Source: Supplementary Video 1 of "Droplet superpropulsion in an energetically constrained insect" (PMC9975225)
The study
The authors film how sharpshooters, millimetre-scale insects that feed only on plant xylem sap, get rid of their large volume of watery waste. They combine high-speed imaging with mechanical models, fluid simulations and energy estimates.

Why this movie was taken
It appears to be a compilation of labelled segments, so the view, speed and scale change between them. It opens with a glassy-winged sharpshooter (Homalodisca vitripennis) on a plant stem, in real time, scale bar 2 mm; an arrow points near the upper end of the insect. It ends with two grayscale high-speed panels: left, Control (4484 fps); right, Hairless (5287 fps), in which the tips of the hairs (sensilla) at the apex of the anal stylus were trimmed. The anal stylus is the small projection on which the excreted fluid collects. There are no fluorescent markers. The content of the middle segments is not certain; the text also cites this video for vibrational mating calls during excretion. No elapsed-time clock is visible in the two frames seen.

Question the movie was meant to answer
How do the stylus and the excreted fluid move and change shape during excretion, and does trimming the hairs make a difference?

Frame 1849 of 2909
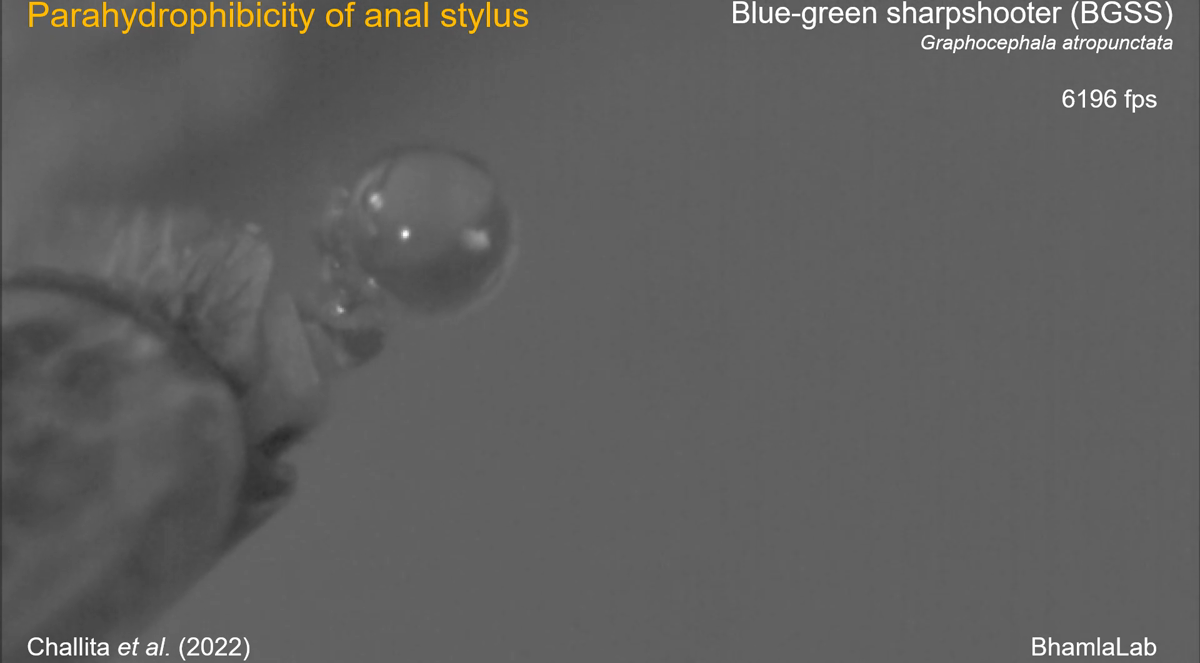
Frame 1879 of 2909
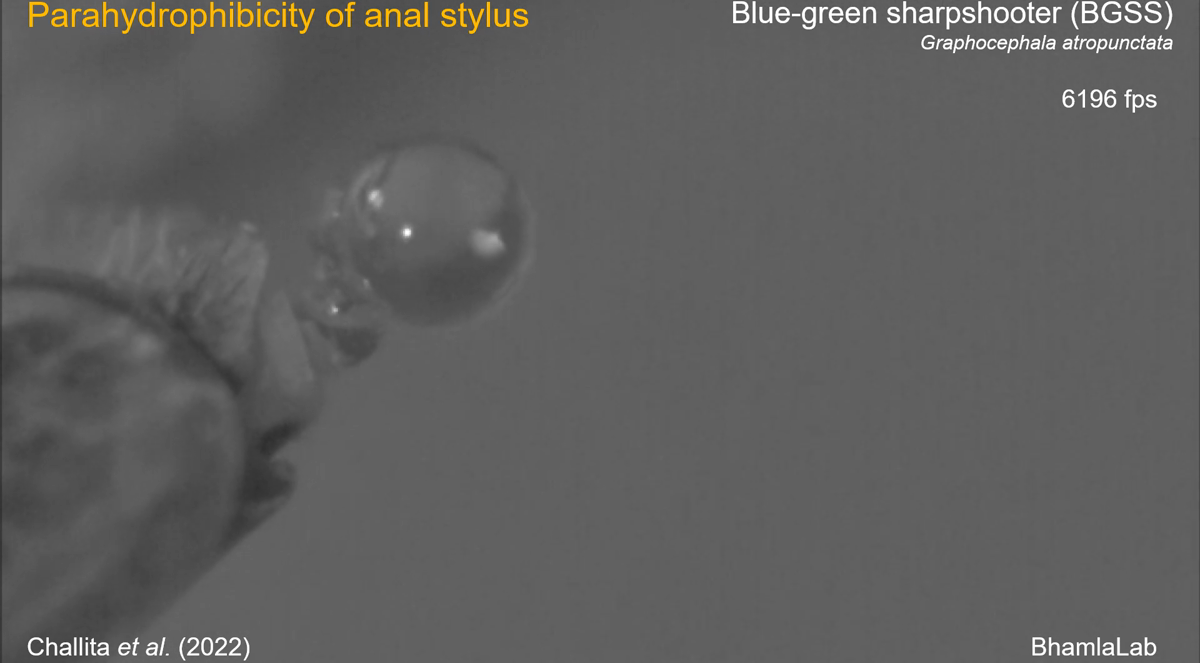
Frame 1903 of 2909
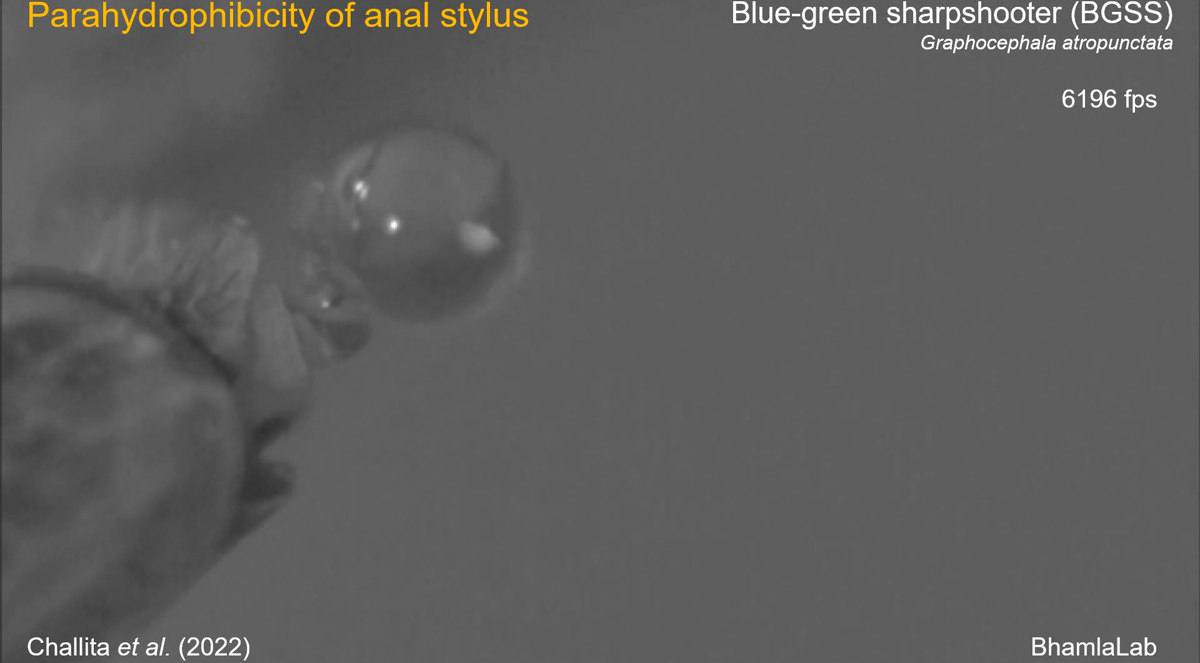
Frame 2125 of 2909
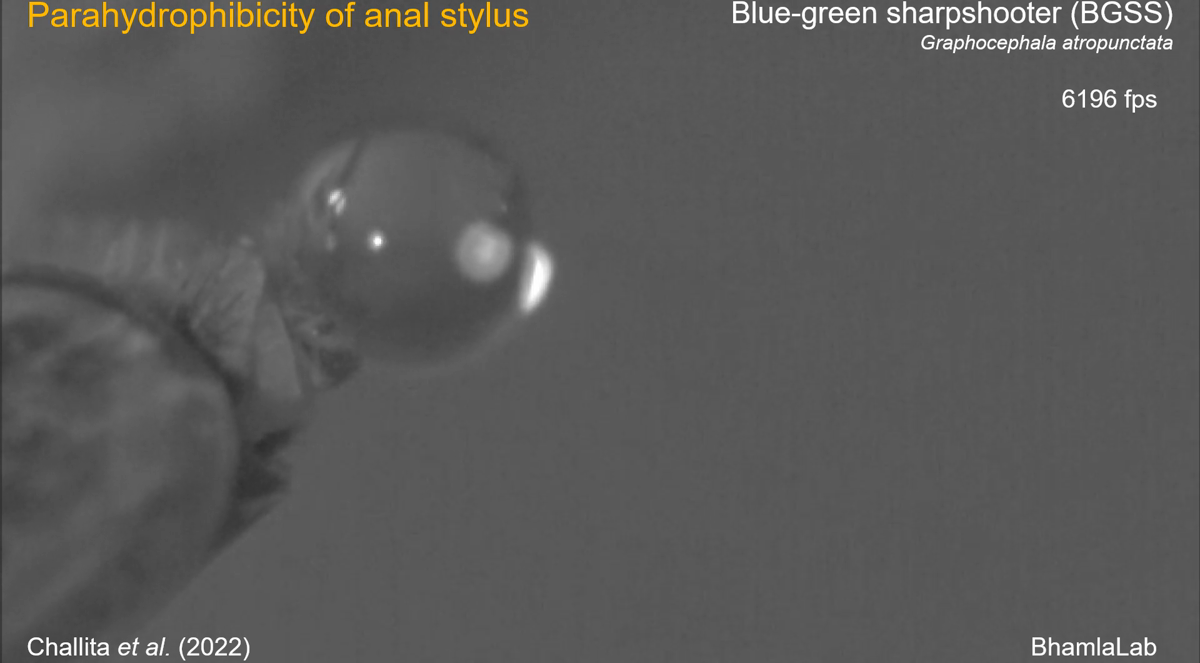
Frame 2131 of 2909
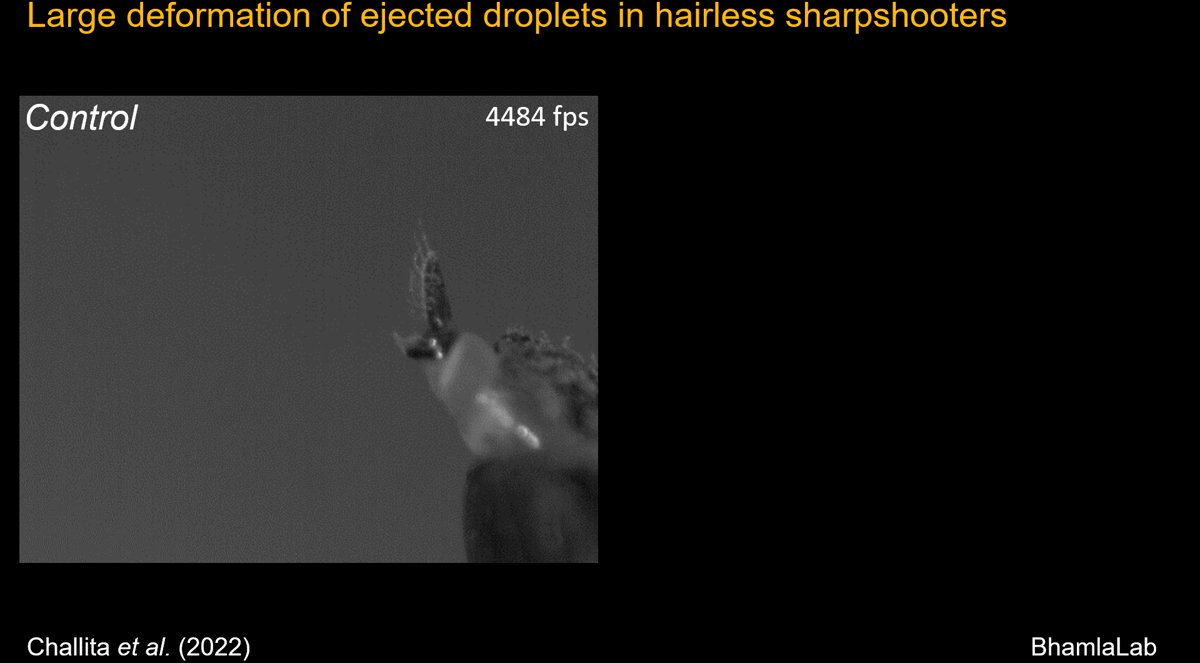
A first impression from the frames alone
Insect shakes a part-filled drop back and forth before holding it, with no throw. Between filling and the quiet hold, the drop swings toward and away from the body several times, by up to about a sixth of its width. The stylus base and bristled tip move less and the abdomen proper stays still. The notes first see it as advance, pause and partial reversal. The build, throw and extend sequence in the first blue-green clip has no such stage. It could be vibrational signalling (the background mentions calls during excretion), a failed release, an attempt to break the fluid neck or settle the drop, a sensory check of drop mass, or passive wobble of drop plus hinge. Participation of the terminal segment makes a purely passive drop wobble less complete as an explanation.

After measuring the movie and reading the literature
Sharpshooter trembles while holding its waste drop
In one of four drop fillings filmed, a blue-green sharpshooter's tail end trembled and shook the attached waste drop without losing it; the paper already plots this event and attributes it to mating calls.

Sharpshooters collect waste water as a drop on the anal stylus and normally fling it off. In one close-up of one blue-green sharpshooter, the half-filled drop is shaken several times without being thrown. This is real: the drop's reflection swings 36 px, about a sixth of the drop's width, with a detrended rms of 7.7 px against 0.2-0.3 px before and after. The caption stays fixed, and lighting flicker is just as strong when the drop is still. It occurs in 1 of the 4 fillings I tracked, and the other two movies cannot test it.

The decisive tests could not be run. There is no vibration recording, no second burst, and only every fifth frame was available. So the cause and function are untested, and the frequency is open: my spectra give about 160 Hz for drop and stylus and 210 Hz for the abdomen, while the published plot has early ripples about 4 ms apart.

What is seen is that the bristled terminal segment and stylus base take part strongly, with a slow excursion in and back lasting as long as the burst. The upper abdomen moves slightly, at about three times its quiet level; the lower abdomen hardly rises above its own. Steps are mostly larger late in the burst and settle quickly after frame 1961. I therefore favour active movement by the insect, about 80%. Several results weaken this. The frequencies of abdomen and drop do not agree, the fixed caption reaches a correlation of 0.41 by noise, the drop moves more than the stylus base only horizontally, and the growth is uneven and not obvious in the published ripples. A passive wobble (about 10%) or a shock to the plant (about 8%) is not excluded.

The finding is already in the source paper. Fig. 3e, headed 'Abdomen vibration', shows what appears to be this clip and plots drop and stylus over 40 ms. The text attributes it to 'vibrational mating calls (while excreting)' and uses it to show that the drop sticks. Abdominal oscillation is a known leafhopper signalling mechanism, but the glassy-winged female's call lasts 1-4 s and this burst about 40 ms, so 'mating call' remains the authors' label. A posture or drop-handling tremor is possible.

One point for the authors: by the figure's own scale bar the swing is about 77 um, not the roughly 10 um on its axis, although my relative speed is similar to theirs. A different definition of displacement may explain this. What is left as new is minor. This is a confirmed, already published event, seen once here.

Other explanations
The first three are alternatives to active movement; the last two accept it.
1. Passive wobble after one kick, about 10% for the whole event. For: the drop moves 3.5 times more than the stylus base horizontally and settles after 1961; drop and abdomen frequencies differ. Against: steps are larger late; the terminal segment takes part with a slow excursion. The tail after 1961 may well be passive.
2. Plant, camera or whole-insect shock, about 8%. For: the upper abdomen moves. Against: its motion is about a tenth of the bristles' or drop's. The support is not visible, so this is not excluded.
3. Flicker or decoding artefact, about 2%. Against: flicker is equally strong in quiet periods; caption fixed.
4. Posture change, aborted release or drop-settling tremor, about 22%. For: slow in-and-out excursion, drop still filling, no throw in the clip. Against: only the authors' label and absence in the other 3 fillings. Not separable from a call without a vibration recording.
5. Sensory check of drop mass, about 3%; untested.

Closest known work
PMC9975225 (source, opened; nearest): the same event, plotted and called a mating call. Left as new: only the small abdomen trace, the comparison with the 3 other fillings and the possible axis-scale discrepancy. No new biology.
PMC6726837 (opened): GWSS female call, 1-4 s, 80-120 Hz with harmonics; other species, no drop.
PMC9006004 (opened): abdominal stretch receptors in Graphocephala fennahi; signals by tymbal buckling and abdominal oscillation; no excretion.
PMC3584064 (search result only): stink bug abdomen vibration signals.
PMC10359272 (search result only): author correction, listed as concerning supplementary information; contents not checked.

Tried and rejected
- First tracking run failed; the second hit its search limit for the stylus base. A check replaces both.
- My first version said the abdomen moves 'in step', that the drop exceeds the stylus base 2.5-3.5 times, and that the swing grows. Narrowed: lower abdomen is weak and the caption control scores 0.41; frequencies differ; the excess is horizontal only; growth is uneven, may be a sampling effect, and is not obvious in the ripples of Fig. 3e.
- Frequency and resonance: not settled from every 5th frame; denser decoding refused.
- Drop-outline fits were noisy during shaking, so the reflection was used; it may misstate the centre's motion.
- GWSS control rms is 1.2/0.44 px and hairless 1.5/2.3 px, well above the quiet BGSS level. They include a smooth reversal (control) and launch frames (hairless), so absence of oscillation there is judged on the traces; a small tremor of about a pixel could be missed.
- Seven literature searches found no other report of drop shaking during calls and no BGSS call description.

